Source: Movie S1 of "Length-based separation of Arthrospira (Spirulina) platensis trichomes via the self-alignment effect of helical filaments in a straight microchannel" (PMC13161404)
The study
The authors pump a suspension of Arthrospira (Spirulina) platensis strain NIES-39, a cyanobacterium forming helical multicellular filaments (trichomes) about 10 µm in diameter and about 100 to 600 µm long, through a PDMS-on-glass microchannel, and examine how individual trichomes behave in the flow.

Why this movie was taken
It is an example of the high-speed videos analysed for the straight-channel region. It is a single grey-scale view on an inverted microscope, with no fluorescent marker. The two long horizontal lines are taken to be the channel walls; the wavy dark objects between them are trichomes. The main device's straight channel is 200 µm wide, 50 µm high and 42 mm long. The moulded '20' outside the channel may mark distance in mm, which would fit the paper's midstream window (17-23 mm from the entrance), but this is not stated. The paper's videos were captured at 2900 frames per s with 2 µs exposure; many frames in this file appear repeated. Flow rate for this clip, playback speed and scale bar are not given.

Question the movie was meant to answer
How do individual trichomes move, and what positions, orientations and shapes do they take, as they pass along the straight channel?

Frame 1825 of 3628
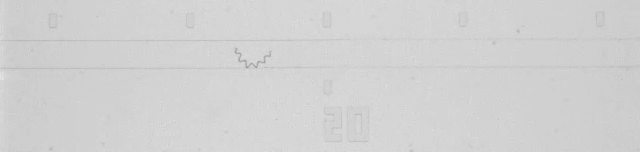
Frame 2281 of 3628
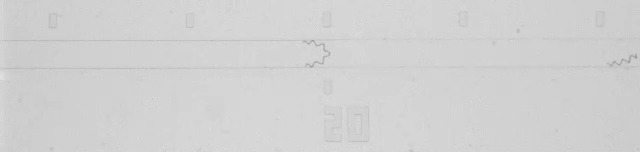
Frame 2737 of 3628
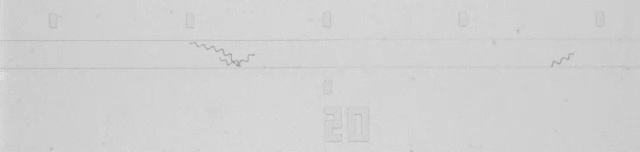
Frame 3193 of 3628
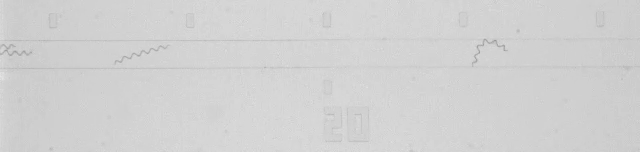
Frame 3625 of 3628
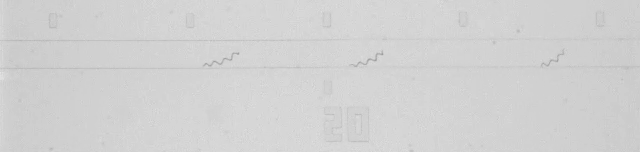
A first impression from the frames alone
Symmetric hairpins are long-lived while one-sided folds reopen. Two hairpins, one present at 2281 and one crossing from 3067 to 3172, kept their shape across the field. U and arch shapes in trichomes of similar length usually opened into the opposite slant within a fraction of the field. This suggests two outcomes for one filament: a travelling fold trapped by balanced drag on both ends, or a repeating swing. Inference: an elastic helix folded symmetrically about midstream is held in tension along both arms, so it has no compressed arm to buckle. The folded trichome that opened between 1086 and 1121 suggests that the trap needs symmetry.

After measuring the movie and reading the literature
Folded filaments that keep their hairpin shape
In this movie two helical cyanobacterial filaments stayed folded in a steady C shape across the whole view while most others of similar size kept changing shape or tilt, two behaviours the source paper already names as its Patterns D and B.

What could not be tested comes first. The view is about 4.7 mm of a 42 mm channel, so later opening cannot be excluded; no force or tension was measured; and the rule that a lasting fold must be symmetric has counts against it.

What is seen supports the first reader's description. Two of two unobstructed hairpins, at frames 2234-2332 and 3074-3172, cross nearly the whole field with the bend in midstream and an end beside each wall. Hairpin 2 matches its first frame at r of at least 0.91 throughout; hairpin 1, tracked in two pieces, at 0.89 or more within each. Of 12 other tracks of similar projected area, 10 fall below 0.1 and the highest lowest-value is 0.38. Some of those are short or not checked as single filaments, and low values include turning as well as bending. The measured hairpins are balanced between arms to about 5% and move more slowly than the other tracks, as an object reaching slow near-wall fluid should (inference).

The finding is already in the source paper, which uses this movie as its example of five patterns. Pattern D is a stable C shape touching both walls; Pattern B is unstable and deforms often. Their fractions are counted at three positions and their lengths overlap. The paper credits uneven shear loading and bending flexibility. Fig. 7 and the supplementary plots were not opened.

Symmetry as the selector is not in the text read, but it is not established here. Of five folds balanced at some moment, two held across the field, two held for the few frames they were clear of other filaments, and one opened, growing more lopsided from 1093 to 1114. The growing imbalance is for the idea; opening from balance is against it, as is a hairpin that formed from a one-sided bend. In this movie one off-centre bend also lasted (2129-2192). In the 300 µm channel three of four folds followed, and in the 150 µm channel one of two, held shape while lopsided, and a nearly symmetric fold in the 150 µm channel cycled open and shut. Those clips differ in width and perhaps flow rate, so they narrow the claim without settling the 200 µm case.

Permanent bends are unlikely in general, because one hairpin forms in view and the paper shows Pattern D trichomes straightening in the expansion, but not excluded for the two best cases.

The nearest other paper opened shows U-shaped hydrogel filaments keeping their form beside longer ones that cycle. The observation is real and ordinary for this paper; only a weak idea about balance is left.

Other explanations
(1) Symmetry is REQUIRED for persistence. Against, first: the fold balanced at 1093 opened; the fourth hairpin came from a one-sided bend; lopsided folds held shape in S5 (22-113, 1639-1716, 2367-2451; imbalance 0.48±0.57, -0.34±0.25, -0.53±0.12, noisy) and S4 (1877-1968; -0.21±0.06); a nearly symmetric fold opened and closed in S4 (596-659). In the main movie, track 2129-2192 stayed bent off-centre (bend -4.1 px, lowest r 0.69). For: the measured lasting hairpins are balanced within about 0.1, and the opening fold grew lopsided. Re of S4/S5 clips is not given. About 8%. (2) Permanently bent filaments. Against: the fourth hairpin forms in view, and Pattern D trichomes straighten in the expansion. Not excluded for hairpins 1-2. About 5%. (3) Length alone decides. For: the source finds D mainly in long trichomes. Against: hairpin areas lie among those of changing filaments; area is a proxy. About 15%. (4) Slow transient that opens beyond the view: cannot be tested here. About 25% for any given hairpin. (5) Repeated frames or compression: objects advance 39-43 px between kept frames while neighbours change. Under 1%.

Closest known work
PMC13161404 (opened): the same movie and the same classes; it does not name symmetry as selector. PMC5687761 (opened by keyword passages): hydrogel nanofilaments in oscillatory channel flow, some U-shaped ones keeping their form, longer ones cycling between bent and coiled; it cites work in which a U shape stabilises semiflexible-filament transport. Same: persistent U versus cycling in pressure-driven flow. Differs: nanoscale, non-helical, oscillatory, slow flow, grouped by length. PMC5945045 (abstract opening only): stiffness of helical and straight A. platensis. Left as new: only the untested idea that left-right balance selects the outcome among filaments of one length.

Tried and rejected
My first report quoted eight low-correlation comparison tracks; that was a selection. The full set of that area range is 12, with two higher values (0.24 and 0.38). It also said both hairpins matched their own first frame throughout; hairpin 1 was only correlated in two pieces. Overlapped objects (288-365, 1450, 3368-3389) were left out of shape statistics. X-only correlation (0.63-0.66) was replaced after seeing the channel tilt. S4/S5 imbalance is noisy and two S5 tracks jumped to a neighbour at the end (1723, 2458), so those samples are not relied on; no correlation was computed for S4/S5 folds. Elapsed time was not derived, since flow rate and frame repetition are unknown.

